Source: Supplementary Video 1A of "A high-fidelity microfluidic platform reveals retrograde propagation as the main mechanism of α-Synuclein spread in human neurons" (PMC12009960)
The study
The authors build two-chamber microfluidic devices, with chambers joined by patterned microchannels 1 mm long, meant to control the direction of axon growth. They use them to study how α-synuclein pathology moves between neuron cultures.

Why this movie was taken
It is part of testing the 'fine leaves' channel pattern with live neurons. Primary hippocampal neurons from embryonic C57Bl6 mice were grown in both the 'forward' and 'reverse' chambers. Lentivirus made the neurons of one chamber express mouse α-synuclein tagged with EGFP (green) and those of the other an mCherry-tagged version; only green is shown here. The green axons come from forward-chamber neurons. The microchannels appear to be on the right and the open reverse chamber on the left (inferred). Spinning-disk confocal, 20x water objective, one image every 15 min, stated as 24 h, although the file has 131 frames. No clock or scale bar is printed.

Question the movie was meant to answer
How do axons from forward-chamber neurons behave at the microchannels and the reverse chamber over time?

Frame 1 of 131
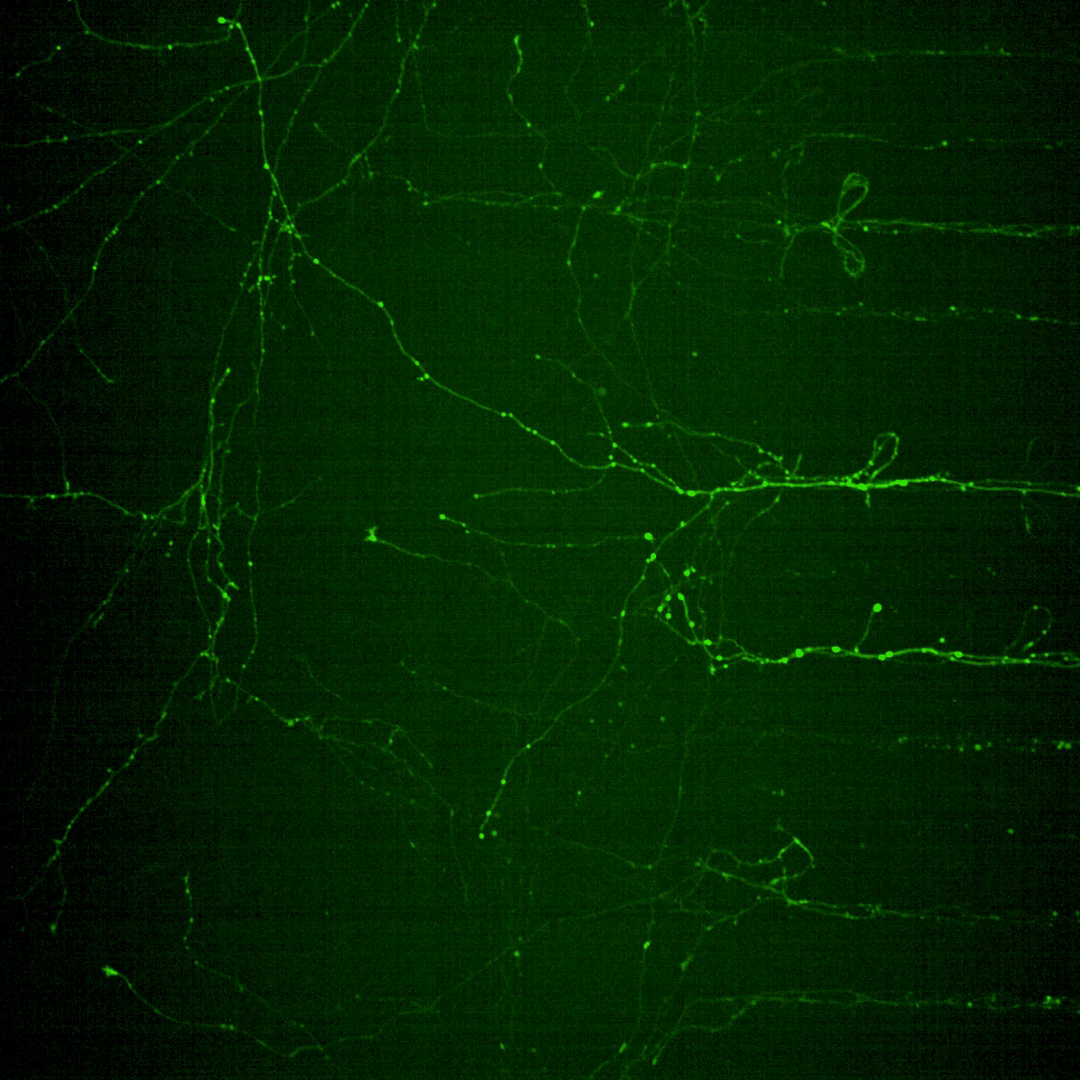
Forward-chamber hippocampal neurons have already sent axons through the microchannels and into the reverse chamber, where they now spread and branch. Their cell bodies lie out of view, and the reverse-chamber neurons are present but unlabelled here, so the axons seem to cross empty space. α-Synuclein-EGFP fills the axons and is brightest in bead-like varicosities; α-synuclein is known to associate with synaptic vesicles, so many beads are probably presynaptic boutons or cargo clusters, though some could be swellings from overexpression or stress.

Growth cones pull axons forward by coupling actin to adhesion sites, while microtubules extend behind and consolidate the shaft. Walls steer them physically. Inside the channels the axons run straight and parallel, several bundled together in the two brightest. At the mouths that constraint ends, and axons fan out, some turning sharply along the boundary. Several axons end in bright, sometimes splayed tips, probably growth cones. Near the exits, a few processes form closed, leaf-shaped loops beside the main bundle, which suggests that axons entered side pockets and followed the curved walls back.

The movie will test whether axons keep advancing, retract, or re-enter channels, and whether the leaves redirect them. One frame cannot show which tips are moving.

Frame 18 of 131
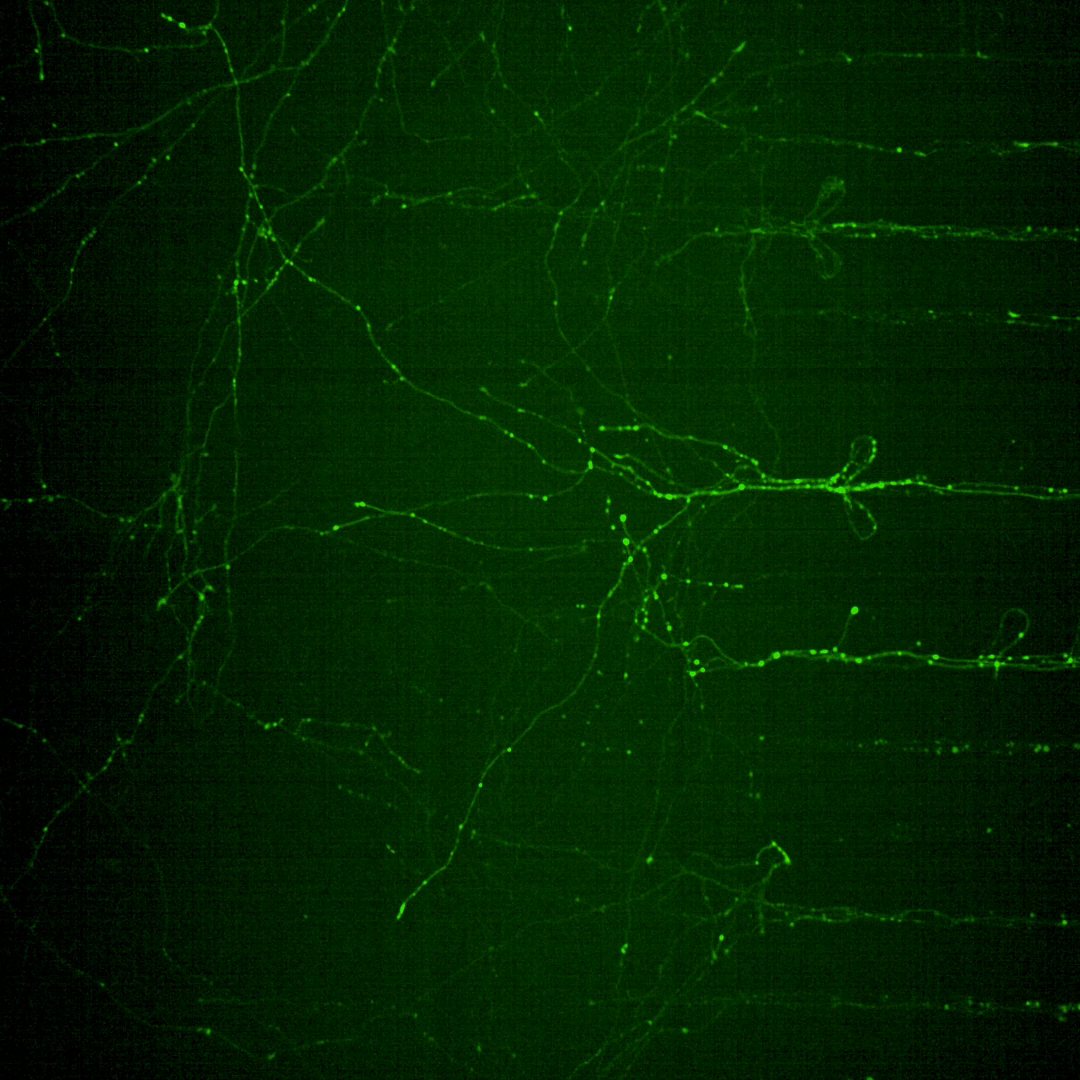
The reverse-chamber side is still in active axon growth, and the leaf design is now seen working. A tip that was just leaving the brightest bundle runs along the mouth-side wall of the second leaf, pauses at its blind end until about frame 10, then follows the opposite wall and rejoins the bundle by frame 13, 3 h after the start. This supports the earlier reading of the loops: axons in other microchannels tend to follow edges and avoid sharp turns [PMC11497309], so a growth cone that meets a wall probably keeps growing along it and the leaf's curve turns it back.

In open space, growth cones advance unevenly. The splayed tip in mid-chamber crosses to the existing axon bundle and slows there, perhaps on contact with axons or unlabelled cells. The long axon descending from the bright bundle barely moves until about frame 12, then advances steadily.

Some axons turn rather than head deeper. One climbs from the bright exit toward the next channel's mouth, and a beaded process grows back toward the channels. Whether it will enter one is not yet clear.

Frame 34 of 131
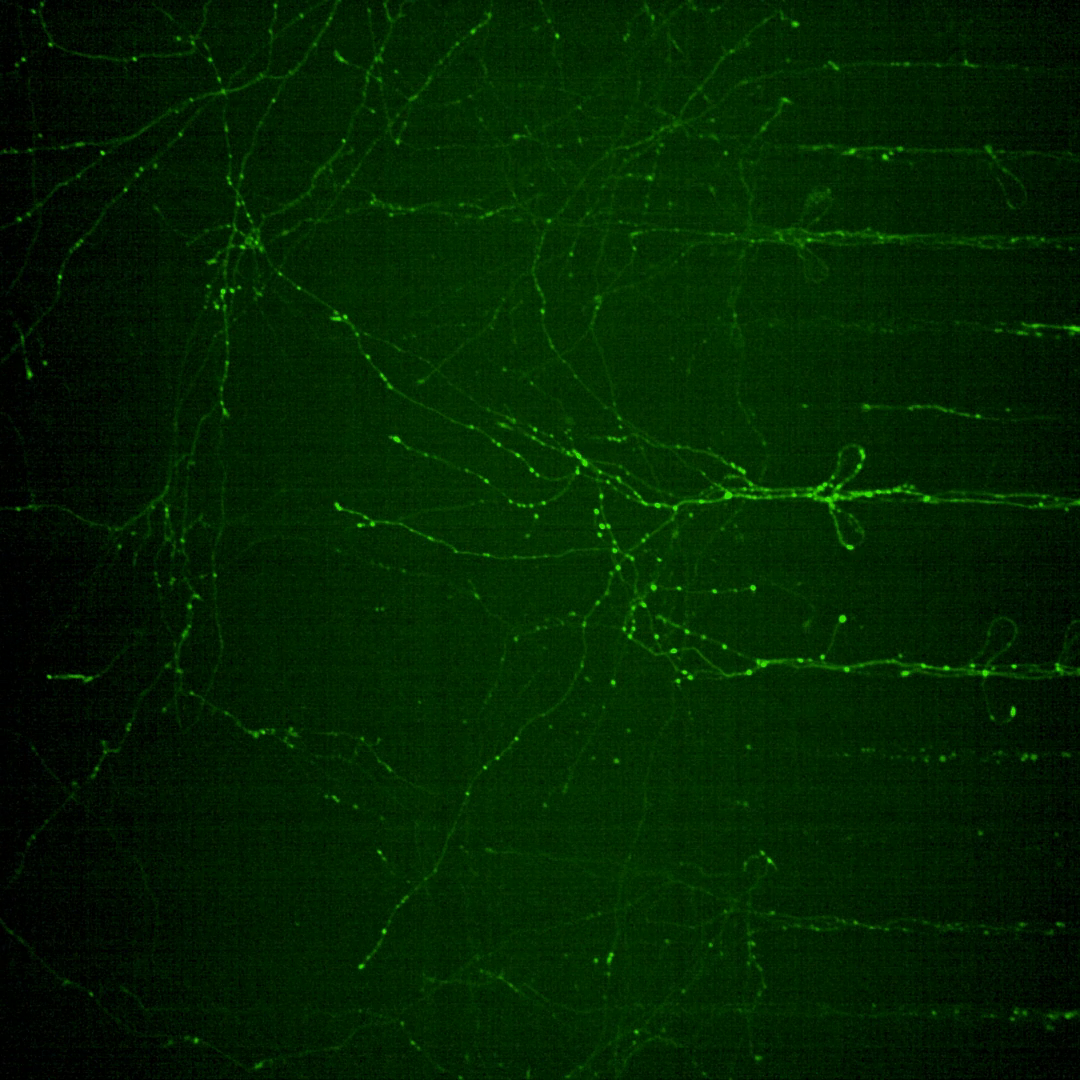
One forward-chamber axon now turns back and re-enters a channel. Around frame 23 a faint growth cone, apparently from the fine processes below the brightest exit, bends toward the channels. It passes the line of mouths in the channel below by about frame 28, veers off that channel's axis, and by frame 34 curls in a path that matches the outline of a leaf, so a wall probably steered it there. The beaded process reached the same mouth by about frame 20 but stops, sending only a brief branch along the boundary near frame 28.

Leaves also capture forward-growing axons. In the lower bundle a bright tip now rounds the leaf opposite the filled one, and in the second channel from the top another closes a loop by about frame 34.

Arrivals continue. A pioneer comes down a channel that carried no visible label, from about frame 20, and by now its bright leading segment nears the mouth, so it needs no established bundle to follow. In the chamber, the long descending axon advances until about frame 26, then stalls. Another growth cone leaves the far axon tract and pushes deeper. The bulb-tipped side branch beside the lower bundle stays put; its position fits the blind end of another leaf.

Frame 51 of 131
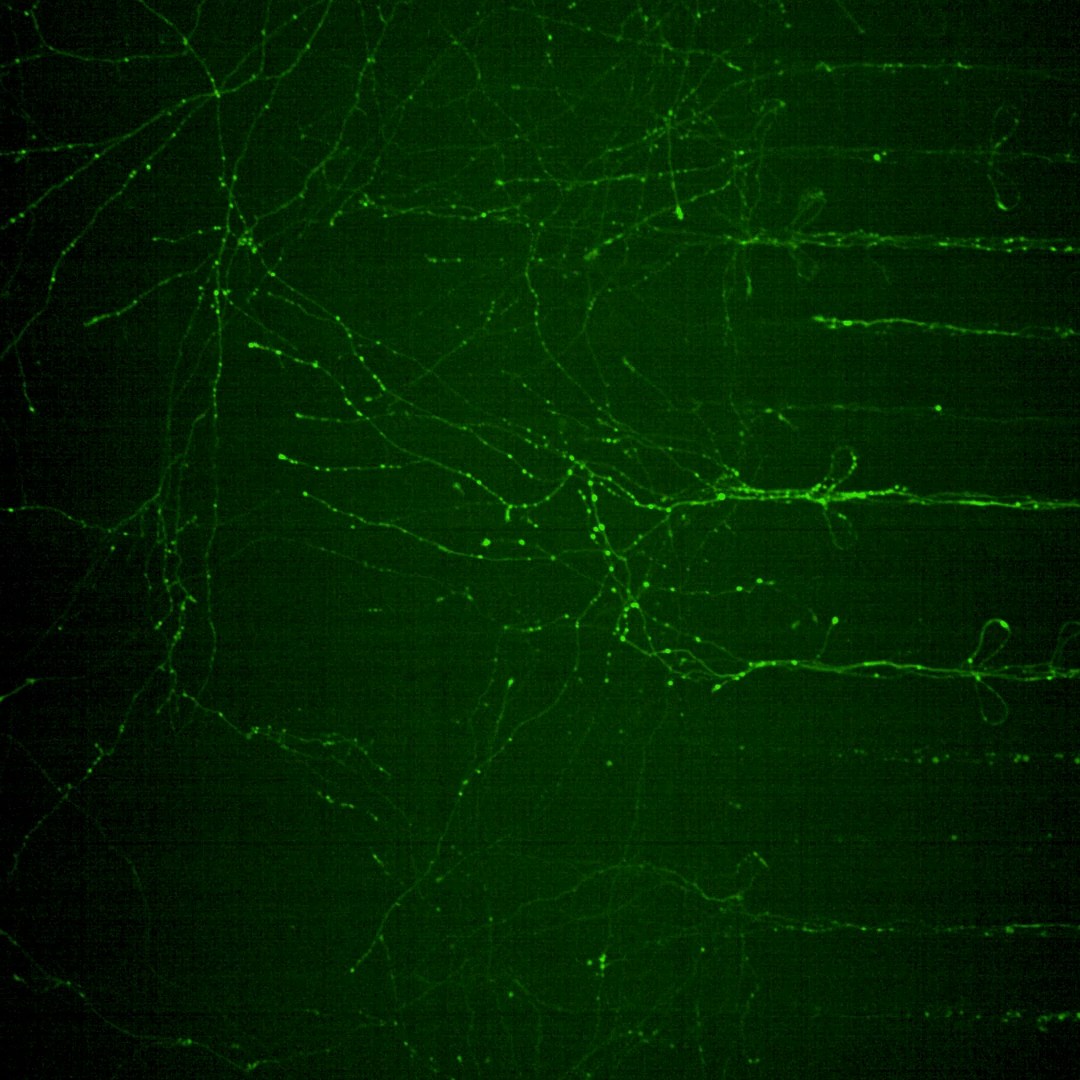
Forward-chamber axons are still arriving, and the pioneer has now left its channel. It crosses the mouth around frames 41–43 without slowing, and by frame 51 a fine growth cone heads obliquely away beyond it. Its shaft dims while one round bead stays nearly fixed, perhaps a swelling or stalled cargo. In the next channel up, a brighter leading front advances steadily until about frame 47, then creeps at less than half that speed. Faint label lay ahead of it, so it may be following earlier axons.

Leaves now hold axons as well as detour them. In the lower bundle the bright tip rejoins by frame 37, crosses the stem, and rounds the opposite leaf by frame 51. In the second channel from the top a tip likewise passes from one leaf to its partner by frame 45 and back by frame 48. Each tip leaves one leaf aimed at the entrance of the other, so following walls probably passes it between the pair.

The faint re-entered axon stays curled in its leaf, and from about frame 40 the beaded process edges past the mouth behind it. In mid-chamber, one outward-pointing axon stalls from about frame 37 while others near it extend. The bulb-tipped branch and the long descending axon barely change.

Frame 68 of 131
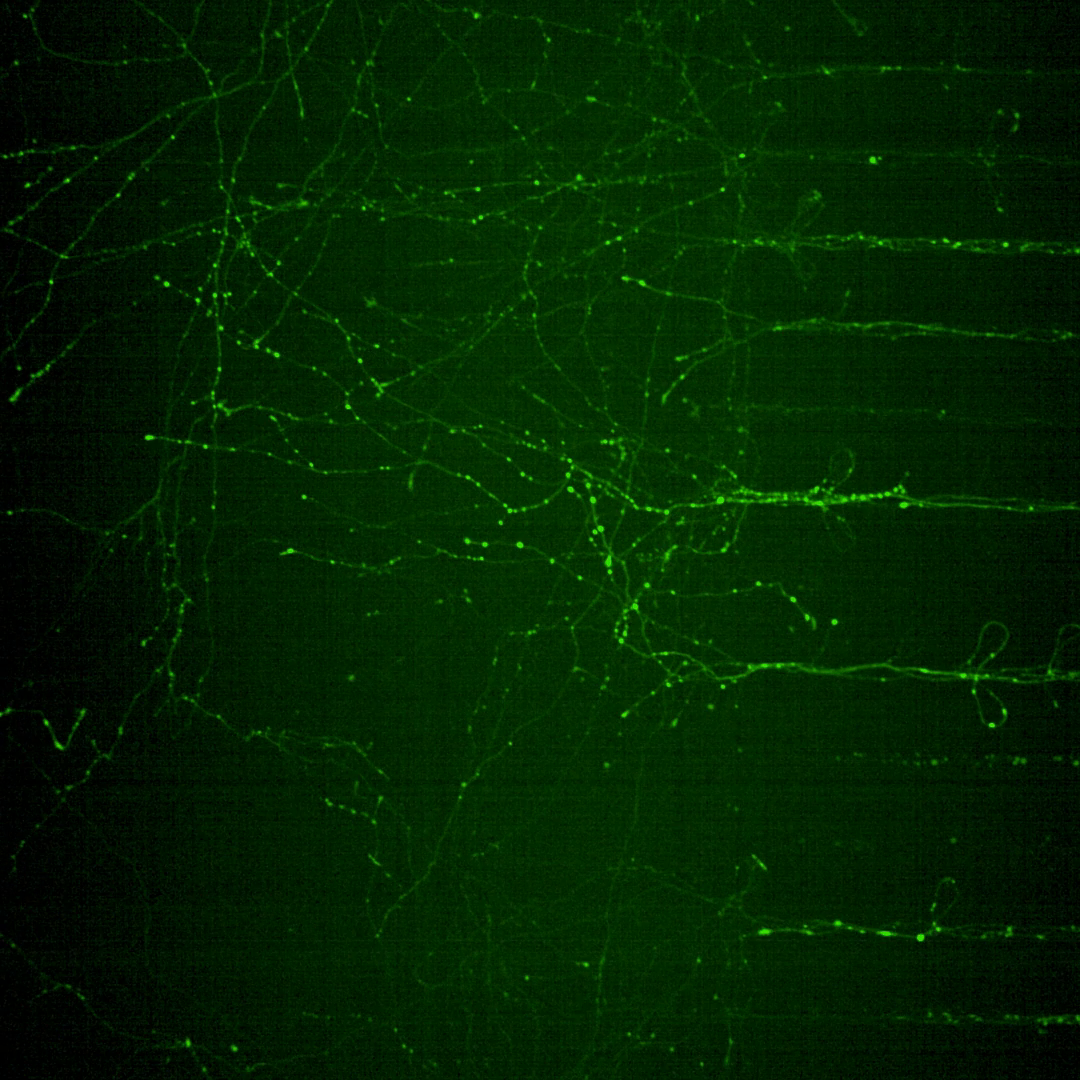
Forward-chamber axons are now defasciculating at a new exit. The leading front two channels above the brightest bundle creeps to its mouth, then splits from about frame 58. One growth cone heads outward and at least two others turn aside, probably because walls no longer hold them together. A fresh front also runs down the brightest bundle, leaves its mouth by about frame 63 and turns sharply into the chamber. Another growth cone crosses the chamber alongside the row of mouths, reaches the brightest bundle's axons by about frame 65 and grows on across them. Two mid-chamber axons reach the far tract around frames 57–60 and one passes it, while their neighbour remains stalled.

In a channel near the bottom, a growth cone catches at a leaf pair around frame 58 and forks. One branch outlines a leaf by about frame 66 while the other probes the opposite side, yet a front nears the mouth by frame 68. In the lower bundle, the tip leaves the upper leaf at frame 54 and starts a second lap of the lower one, so this pair acts as a closed circuit.

The beaded process runs forward from about frame 61 and by frame 64 lies along the faint axon's path into the same leaf: a second re-entry, deflected like the first. The long descending axon has shortened slightly.

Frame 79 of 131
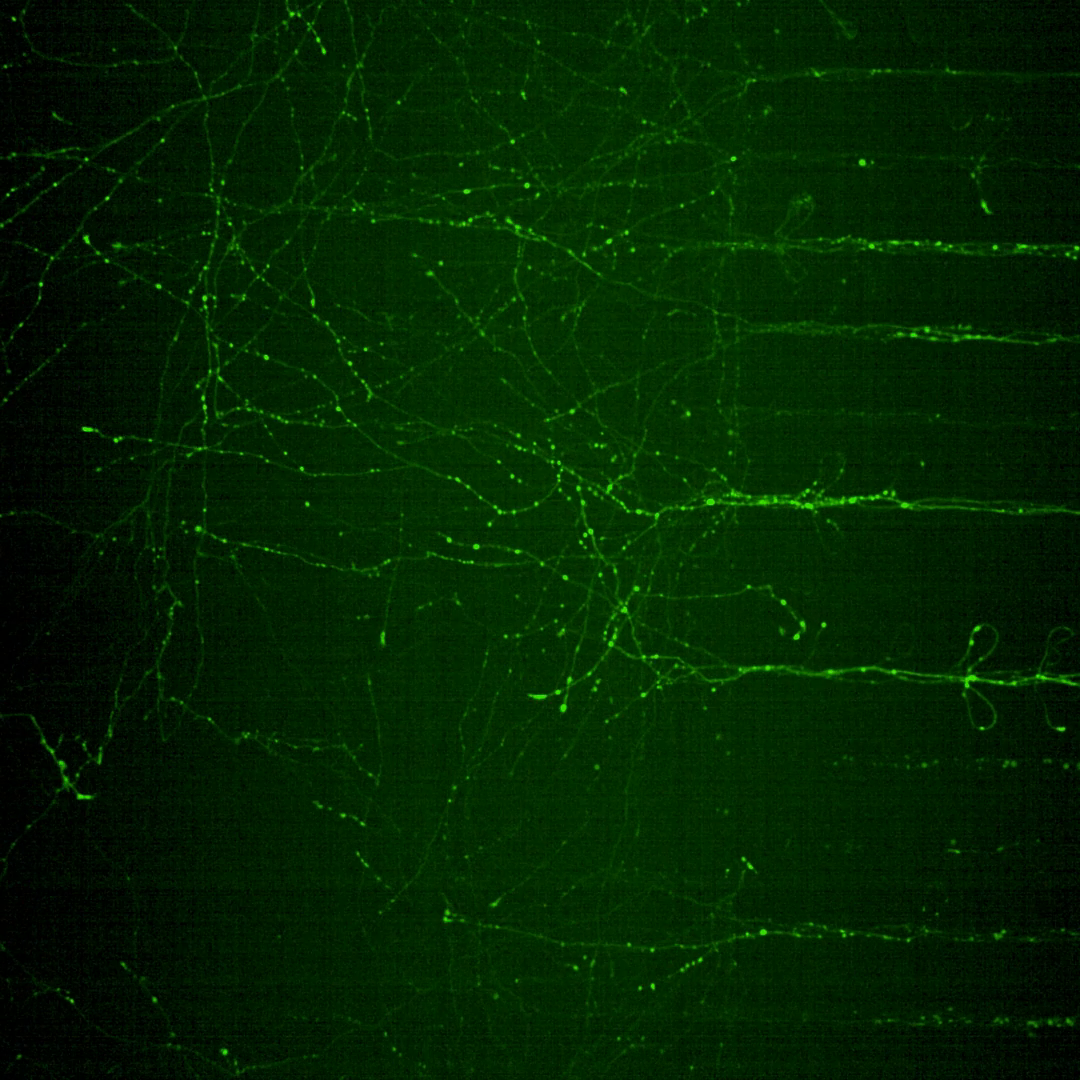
Forward-chamber axons are now colonising the reverse chamber faster, and the leaf-delayed channel near the bottom shows its output. Its leading growth cone, near the mouth at frame 68, runs steadily and almost straight outward with no obvious stall, trailing a thin beaded shaft, while a second process diverges behind it. At the split exit, the outward cone slows until about frame 73, then speeds up. One of its siblings reaches the brightest bundle's axons and another turns outward. A fresh bright front follows down the same channel, probably using the earlier axons as a substrate.

Two growth cones of separate origin, the one that crossed the chamber from above and the one that came down the brightest bundle, descend past the lower bundle's axons, meet around frames 77–78 and begin to part at frame 79. A formerly lagging mid-chamber axon reaches the far tract, so contact with axons need not stop growth.

In the lower bundle, the circling tip finishes the lower leaf by about frame 71 and climbs the upper one again. The beaded process hooks round its leaf beside the faint axon's tip instead of extending inward. The long descending axon continues to shorten, probably by retraction.

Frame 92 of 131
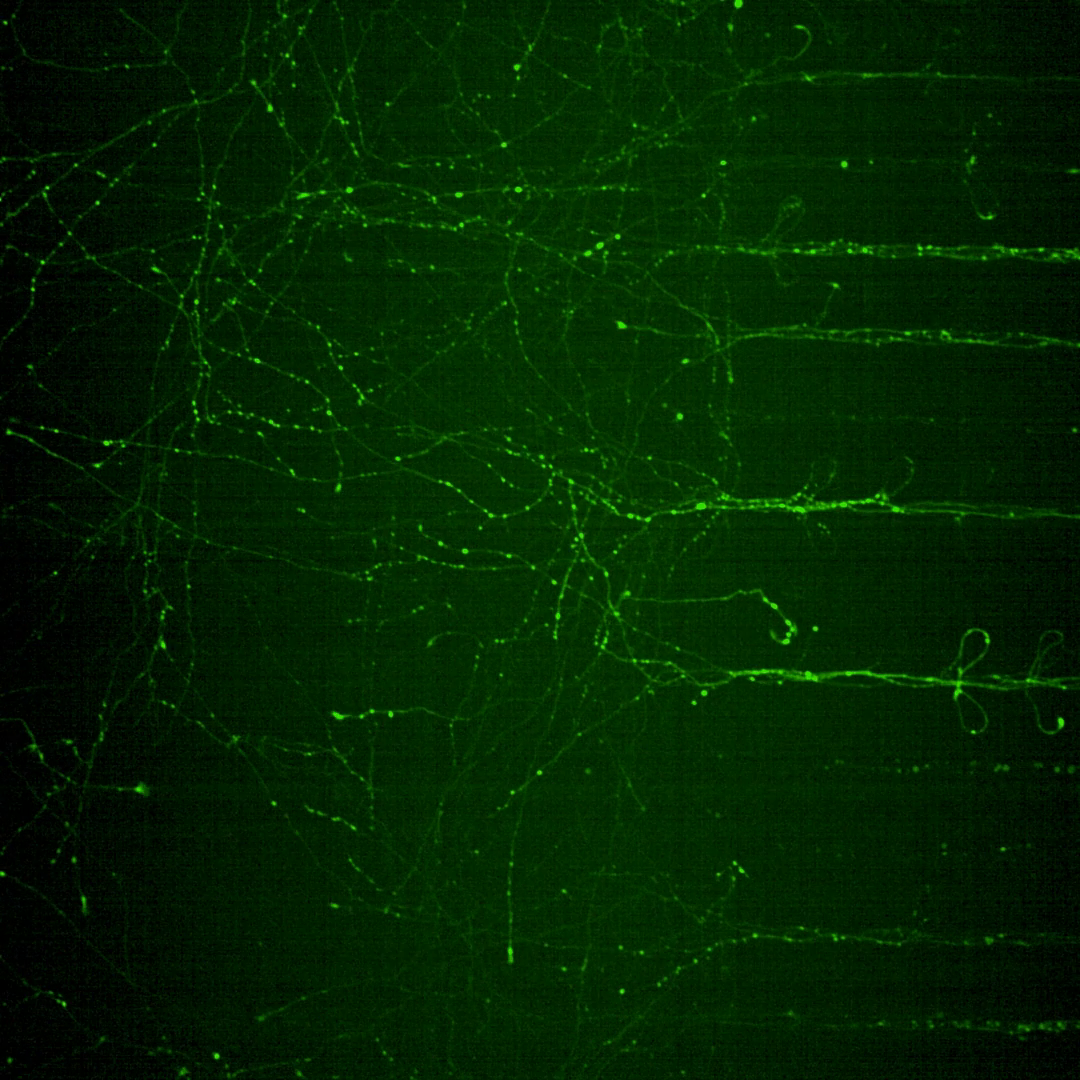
Forward-chamber axons now arrive as successive waves. The bright front in the split-exit channel advances steadily, at about one channel spacing per hour, through the mouth where its predecessor slowed and into open space; earlier shafts probably offer an adhesive path. Beside it, one process turns off obliquely and another descends along the row of mouths, so fanning out recurs at this exit.

The two growth cones that met below the brightest exit have separated. One turns outward, quickly at first and then more slowly, while the other descends a long way almost straight, so cones that touch do not have to travel on together. A mid-chamber axon crosses the far tract and reaches the edge of view. Near that edge, a growth cone heads back toward the channels after about frame 88, still far from any mouth.

Leaves keep capturing axons: processes brighten and extend off both the split-exit channel and the brightest bundle around frames 90–92. In the lower bundle, the circling tip rounds the upper leaf and by about frame 92 enters the lower one for a third time. The hooked, re-entered process curls tighter without penetrating further, consistent with deflection by its leaf. The long descending axon's tip is no longer distinguishable; it may have retracted fully or dimmed.

